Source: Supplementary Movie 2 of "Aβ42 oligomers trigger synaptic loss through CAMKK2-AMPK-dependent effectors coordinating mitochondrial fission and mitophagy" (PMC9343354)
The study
The authors treat cultured mouse cortical pyramidal neurons with synthetic oligomers of amyloid-β 1–42 (Aβ42o), a peptide linked to Alzheimer's disease, and examine mitochondria, the autophagy and lysosome system, and spines in the dendrites.

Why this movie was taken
It is the Aβ42o-treated example; a companion movie shows a control dendrite. It shows one dendritic segment of a primary cortical neuron at about 21 days in vitro, electroporated at embryonic day 15.5 with three markers: mito-mTagBFP2 (mitochondria), LAMP1-mEmerald (lysosomes) and RFP-LC3 (autophagosomes). In the merged single panel these appear to be shown as blue, green and red respectively; the colour key is not printed, and is inferred from the fluorophores. Overlap of green and red would look yellow or orange. Live confocal imaging, one frame every 15 min for 14 h following treatment (57 frames). No clock or scale bar is visible in the frames supplied.

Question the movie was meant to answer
Do the mitochondrial, lysosomal and autophagosomal signals in the dendrite change over 14 h of Aβ42o treatment, and if so, where and how do they relate to each other?

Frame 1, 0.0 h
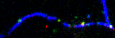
The dendrite of this cortical neuron holds an energy-supplying mitochondrial network and a system for clearing worn parts. In dendrites of mature pyramidal neurons, mitochondria are typically long tubes, kept so by fusion outweighing Drp1-driven fission; they supply ATP and buffer calcium for nearby synapses. Autophagosomes, which recruit LC3 to their membranes, enclose cargo such as damaged mitochondria, then fuse with LAMP1-bearing lysosomes that digest it. The experiment asks whether Aβ42 oligomers disturb this balance, and whether any mitochondrial loss coincides with gathering of the clearance organelles.

At the start, the network looks largely intact: mitochondria lie end to end as long, smooth tubes along most of the shaft and up the side branch, with only short gaps. The tubes may each be several mitochondria too close to resolve. LAMP1 compartments are few and discrete, and some also carry LC3: one in a gap between mitochondria, one against a mitochondrion farther along, and one at the branch point where all three markers coincide. These are probably autolysosomes or touching organelles, reflecting basal turnover; overlap at this resolution does not prove mitophagy. Faint spots off the shaft cannot be assigned to this neuron, because its outline is unlabelled.

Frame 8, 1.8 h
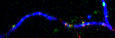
Over these first two hours the dendrite keeps its mitochondrial network, apart from one weak spot. The gap before the branch point closes by 0.8 h and the one past the crest by 1.2 h, so neighbouring mitochondria have slid together or fused; without a matrix-mixing test the two look alike. An LC3- and LAMP1-bearing focus sits on the first junction from 0.5 to 1.5 h, while it rejoins, so clearance organelles can stand where mitochondria meet. The short mid-shaft mitochondrion goes the other way: it loses about 40% of its signal within 15 min and stays dim. In that same frame the mixed spot fades from the gap beside it and one brightens at its other end; by 1.8 h both markers lie along the remnant. That could be early local fragmentation and engulfment, but matrix loss, sliding or a small focus shift would also fit.

The clearance organelles are mobile. The triple-positive spot at the branch point is gone by 1.2 h, a LAMP1-rich compartment persists in the side branch from about 1 h, and one carrying LC3 as well settles near the far end of the long tube. The cluster on the neighbouring mitochondrion fluctuates, consistent with transient contacts or focus rather than steady build-up.

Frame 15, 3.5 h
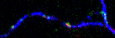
The mitochondrial network begins to break at two new places. At 2.5 h the long tube parts just before the crest and the gap stays open; only a faint LC3 spot and no LAMP1 compartment lies there, so this break has no visible lysosome. At the branch point, LAMP1- and LC3-bearing compartments arrive by 2.2–2.5 h and form one bright triple-positive spot at 3.0 h, as the shaft mitochondrion separates from the junction. By 3.2 h the spot has dispersed while LAMP1 brightens inside the side branch, so part of it has probably moved there; the separation remains. Local Drp1-driven fission could explain both breaks, and lysosome contacts mark many fission sites in other cells (PMC8429648); retraction of abutting mitochondria would also fit.

Past the crest, LAMP1 with some LC3 arrives at 2.2 h on the junction that had closed earlier, and by 3.5 h the mitochondrial signal there has fallen by about half. In mid-shaft the remnant instead regains its connection toward the branch point by 3.2–3.5 h, while LC3 and LAMP1 brighten on it. That is consistent with an autolysosome, though digestion is not shown. Most mitochondria remain long, so any disturbance is still focal.

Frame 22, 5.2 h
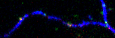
The mitochondrial network keeps remodelling in both directions. At the branch point, the shaft mitochondrion stays separated until 4.0 h, then reaches the junction by 4.5–4.8 h and remains there, so that break is reversible: sliding, extension or refusion would fit better than clearance. A LAMP1-rich compartment settles at the base of the side branch at 4.0 h and stays through the rejoining, so a lysosome parked here need not mean the mitochondrion is being lost.

Past the crest, the junction that had thinned under LAMP1 opens into a gap by 4.0 h, with LC3 overlapping as it parts. That order suits lysosome-associated fission, but the same two mitochondria were already separate here at 0 h, so they could simply have parted again.

In mid-shaft a new gap cuts the tube slightly nearer the branch point by 4.0 h, with no LAMP1 focus there. The short piece between now belongs to the remnant, so it has changed partners by fusion and fission or by sliding. The break before the crest persists. The LC3–LAMP1 compartment near the far end of that tube appears farther along at 4.2 h and settles short of the break from 4.8 h, already carrying both markers, which suggests transport of an existing autolysosome.

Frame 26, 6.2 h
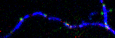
The mitochondrial network becomes more divided in the side branch, where a break again forms at a clearance organelle. A LAMP1 compartment rides on the mitochondrion at 5.2–5.5 h; by 5.8 h the tube narrows sharply there, weak LC3 joins LAMP1 at 6.0 h, and by 6.2 h a gap opens with both markers at the mitochondrion's tip. This resembles the earlier sequence past the crest and would fit lysosome-associated fission, although a lysosome could also simply collect at a junction between abutting mitochondria.

Toward mid-shaft, the gap between the past-crest mitochondrion and the remnant, present since the start, is crossed by only a faint thread of mitochondrial signal at 5.2 h, gone by 5.5 h. LAMP1 and LC3 occupy the gap at 5.8 h and then leave it, so here they visit an existing break rather than make one. The remnant keeps its signal under its LC3–LAMP1 puncta, which argues against rapid digestion.

The LAMP1 compartment parked at the branch point overlaps strongly with LC3 at 6.0 h, possibly through autophagosome fusion, yet the mitochondria there stay joined.

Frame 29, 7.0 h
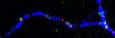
Clearance organelles shift between mitochondria while the network stays divided. Past the crest, the LAMP1 compartment that had capped the crest mitochondrion spreads across the gap by 7.0 h to touch the mitochondrion beyond. Mitochondrial signal in the gap stays low, so the lysosome spans the two without their having rejoined. Before the crest, the LC3–LAMP1 compartment remains parked on the tube.

In mid-shaft the remnant keeps its signal beneath its mixed puncta but parts again from the tube toward the branch point by 6.8–7.0 h. No LAMP1 compartment lies at that gap, so sliding or fission without a visible lysosome would fit better than digestion.

The side-branch gap outlasts the departure of LAMP1, which is gone by 6.5 h, leaving at most weak LC3. At the branch point, LAMP1 resolves into two foci, with LC3 clearest on the shaft one, while the mitochondria stay joined.

Sharp LC3-only spots appear on the past-crest mitochondrion at 6.5 h, before the crest at 6.8 h and in the mid-shaft gap at 7.0 h. Each is a pinpoint lasting one frame, and similar ones flash off the dendrite, so they cannot be counted as autophagosomes.

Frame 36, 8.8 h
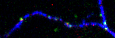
Clearance organelles now line the isolated mitochondrion past the crest, and it divides near one end. LAMP1 marks both its ends by 7.3–7.5 h. By 8.2 h a LAMP1 compartment sits within its length, next to a new narrowing that leaves a small piece toward mid-shaft, which would fit lysosome-associated fission. At 8.8 h the main body looks beaded under LAMP1 and weak LC3 but keeps about 90% of its mitochondrial signal, so turnover is not evident. The mid-shaft remnant survives and is slightly brighter at 8.0–8.2 h, its LC3-rich part lying apart from its LAMP1-rich part by 8.5 h, probably neighbouring organelles rather than one autolysosome.

Elsewhere contact does not mean loss: both branch-point LAMP1 foci persist, with fluctuating LC3, on joined mitochondria. The side-branch gap narrows by 8.8 h without fully closing.

A short mitochondrial process stands up from the tube between mid-shaft and the branch point, and a separate fragment beside the side branch comes and goes. Either could lie in a neurite crossing this dendrite, though a mitochondrial side branch is possible for the first.

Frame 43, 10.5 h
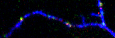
The mid-shaft remnant persists beneath its LC3–LAMP1 pair: its mitochondrial signal at 10.5 h is about what it was from 0.2 h. What changes is its link toward the branch point, bridged faintly at 9.0–9.5 h and thinner again by 10.5 h. A clearance organelle has therefore stood on this mitochondrion for hours without measurable loss of its matrix marker, which argues against steady digestion. The mitochondrion past the crest also keeps its signal. A LAMP1 compartment moves along it toward the crest, and its pieces look more continuous by 10.5 h.

At the branch point, the shaft LAMP1 focus disappears by 9.0 h and the side-branch one weakens, with the mitochondria still joined. A mixed LAMP1–LC3 compartment settles farther up the side branch from 9.2 h, beside the old gap; the gap closes by 10.0 h with the compartment still there, so here a lysosome accompanies rejoining.

A mitochondrion approaches the side branch at 9.2 h, touches it at 9.5 h, and one lies on the opposite side from 10.0 h. This is probably transport along a crossing neurite, perhaps an axon, rather than fusion or new branching.

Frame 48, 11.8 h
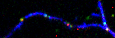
The dendrite is still reshuffling which mitochondria are joined. The break before the crest, open since 2.5 h, closes by 11.2 h with no LAMP1 at the site. By 11.8 h a different gap has opened on the other side of that short segment, beside the LC3–LAMP1 compartment parked there since 4.8 h. The segment has thus changed neighbours: fusion on one side and fission on the other would do this, as would sliding. The past-crest mitochondrion becomes smoother and nearly continuous by 11.2–11.5 h. LAMP1 brightens at its end and at the facing crest end, where a narrow gap remains. In mid-shaft, LC3-rich and LAMP1-rich foci persist side by side on mitochondrial signal.

At the branch point, LAMP1 stays strong in the side-branch base, while a triple-positive focus on the shaft appears to move past the junction between 11.0 and 11.2 h. Where it stops, the shaft mitochondrion pinches but is not yet clearly broken.

LAMP1 briefly occupies the contact between the side branch and the neighbouring mitochondrion, leaves by 11.0 h, and a gap follows at 11.5 h; separation of crossing neurites' mitochondria would fit better than clearance.

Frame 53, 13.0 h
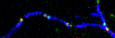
The lysosome-marked junction past the crest changes partners. By 12.0 h mitochondrial signal and LAMP1 bridge the narrow gap between the crest and past-crest mitochondria. By 12.8 h the crest tube has parted just behind its LAMP1-bearing tip, leaving that small piece against the past-crest mitochondrion. Lysosome-associated fission would fit, since LAMP1 had been on that tip since 11.2 h, but sliding of abutting mitochondria remains possible.

Mid-shaft does the same. By 13.0 h the small end piece of the past-crest mitochondrion has joined the remnant, which now reaches out as a brighter tube from its LC3–LAMP1 pair, with a narrow gap behind the piece. The gap toward the branch point remains, as does the one beside the LC3–LAMP1 compartment before the crest.

Just past the junction, the shaft mitochondrion, pinched since 11.2 h, parts by 12.8 h beneath a focus that is now mainly LC3 and LAMP1. Local fission or retraction at a clearance organelle would explain this; loss of that stretch is also possible. In the side branch, the mitochondrion's far end has receded by 13.0 h, with LC3 and LAMP1 beyond it. LAMP1 revisits its contact with the neighbouring mitochondrion at 12.0–12.2 h, yet that contact re-forms by 12.8 h.

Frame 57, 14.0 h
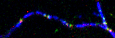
The lysosome-associated remodelling recurs at the crest. LAMP1 appears within the crest tube at 13.8 h, when the mitochondrial signal there has already dropped to roughly a quarter; at 14.0 h LAMP1 has gone and a narrow gap remains. At this sampling, which came first cannot be told. The LAMP1-bearing tip, parted from this tube until 13.5 h, has rejoined it by 13.8 h and is again separated from the past-crest mitochondrion, so it has switched back. The gap beside the LC3–LAMP1 compartment before the crest, open since 11.8 h, is partly bridged from 13.2 h with both markers still there. The break past the junction stays open as LC3–LAMP1 foci gather around it.

In the side branch, LAMP1 appears partway along the mitochondrion by 13.8 h and lies closer to the base at 14.0 h, probably transported. The mitochondrion's far end partly re-extends, so its recession was not simply loss.

After 14 h the dendrite carries a more divided network, with about six gaps along the shaft in the last hours against two to four in the first two, yet total mitochondrial signal has fallen by less than 10%. This is fragmentation and partner exchange rather than clearance; complete mitophagy remains unshown, and attributing this to Aβ42o needs the control.

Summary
This dendrite's mitochondria become more divided but are not visibly lost, while LC3- and LAMP1-bearing compartments move and park among them. At 0 h the tubes are long, with a few short gaps, and within 15 min the mid-shaft mitochondrion dims and stays dim. From 2.5 to 6.2 h breaks open before the crest, past it, at the branch point, in mid-shaft and in the side branch. Many heal: the branch point by 4.8 h, the side branch by 10.0 h, and the break before the crest by 11.2 h. New ones replace them: beside a parked LC3–LAMP1 compartment by 11.8 h, and at the crest and past the junction by 12.8 h. Short segments therefore change neighbours, at mid-shaft (3.2–4.0 and 13.0 h), before the crest (11.2–11.8 h) and at the crest (12.8–13.8 h). The mid-shaft remnant keeps its signal under its LC3–LAMP1 pair and is brighter from 13.0 h.

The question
Partly. The mitochondrial network fragments: two to four gaps along the shaft in the first two hours, about six in the last two, while total mitochondrial signal falls by less than 10%. The number of LAMP1 and LC3 foci does not clearly rise; it dips at 4–8 h and returns to about its starting level, and early mobile clusters give way to foci parked before the crest, past it, in mid-shaft and at the branch point. LAMP1 precedes or accompanies breaks past the crest (2.2–4.0 h), in the side branch (5.2–6.2 h) and past the junction (11.2–12.8 h), but the long-lasting break before the crest and the mid-shaft cut have none, and LAMP1 also sits where mitochondria rejoin. The movie supports focal fragmentation and partner exchange, not completed mitophagy. In the companion inverse-peptide dendrite the same count gives about one gap or fewer, and one LC3–LAMP1 focus stays parked for 14 h on a mostly continuous tube. That contrast fits an Aβ42o effect on mitochondria, but one segment each, displayed at different settings, cannot establish it.

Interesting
1. LAMP1 often lies near breaks, but about half of the sustained openings along the shaft had LAMP1 close by in the preceding hour, no more than expected when about half the shaft lies that close. Confidence in a specific association is low. Lysosome contacts in dendrites of human neurons last little over a minute on average (PMC7985376) and in other cells lysosomes join fission sites late, after Drp1 (PMC8429648), so 15-min frames could miss them. Test: image every few seconds with labelled Drp1 and Rab7, perturb each, and compare with randomised lysosome positions.

2. Small mitochondrial segments swap neighbours. Repeated fission and fusion, or sliding of abutting mitochondria, could do this. Confidence is moderate for the exchange, low for true fusion. Test: photoactivate matrix protein in one piece and watch for mixing, with and without Mfn1/2 or Opa1.

3. LC3–LAMP1 foci stay near the same places for hours, in mid-shaft almost throughout and before the crest from 4.8 h, without measurable loss of mitochondrial signal in mid-shaft. The companion dendrite has one too, so parking alone need not reflect Aβ42o. These could be slow autolysosomes or sites visited by successive organelles. Confidence is high for recurrence, low for stalling. Test: track faster with photoconvertible LAMP1, and measure pH, cathepsin activity and mito-Keima in treated and untreated dendrites.

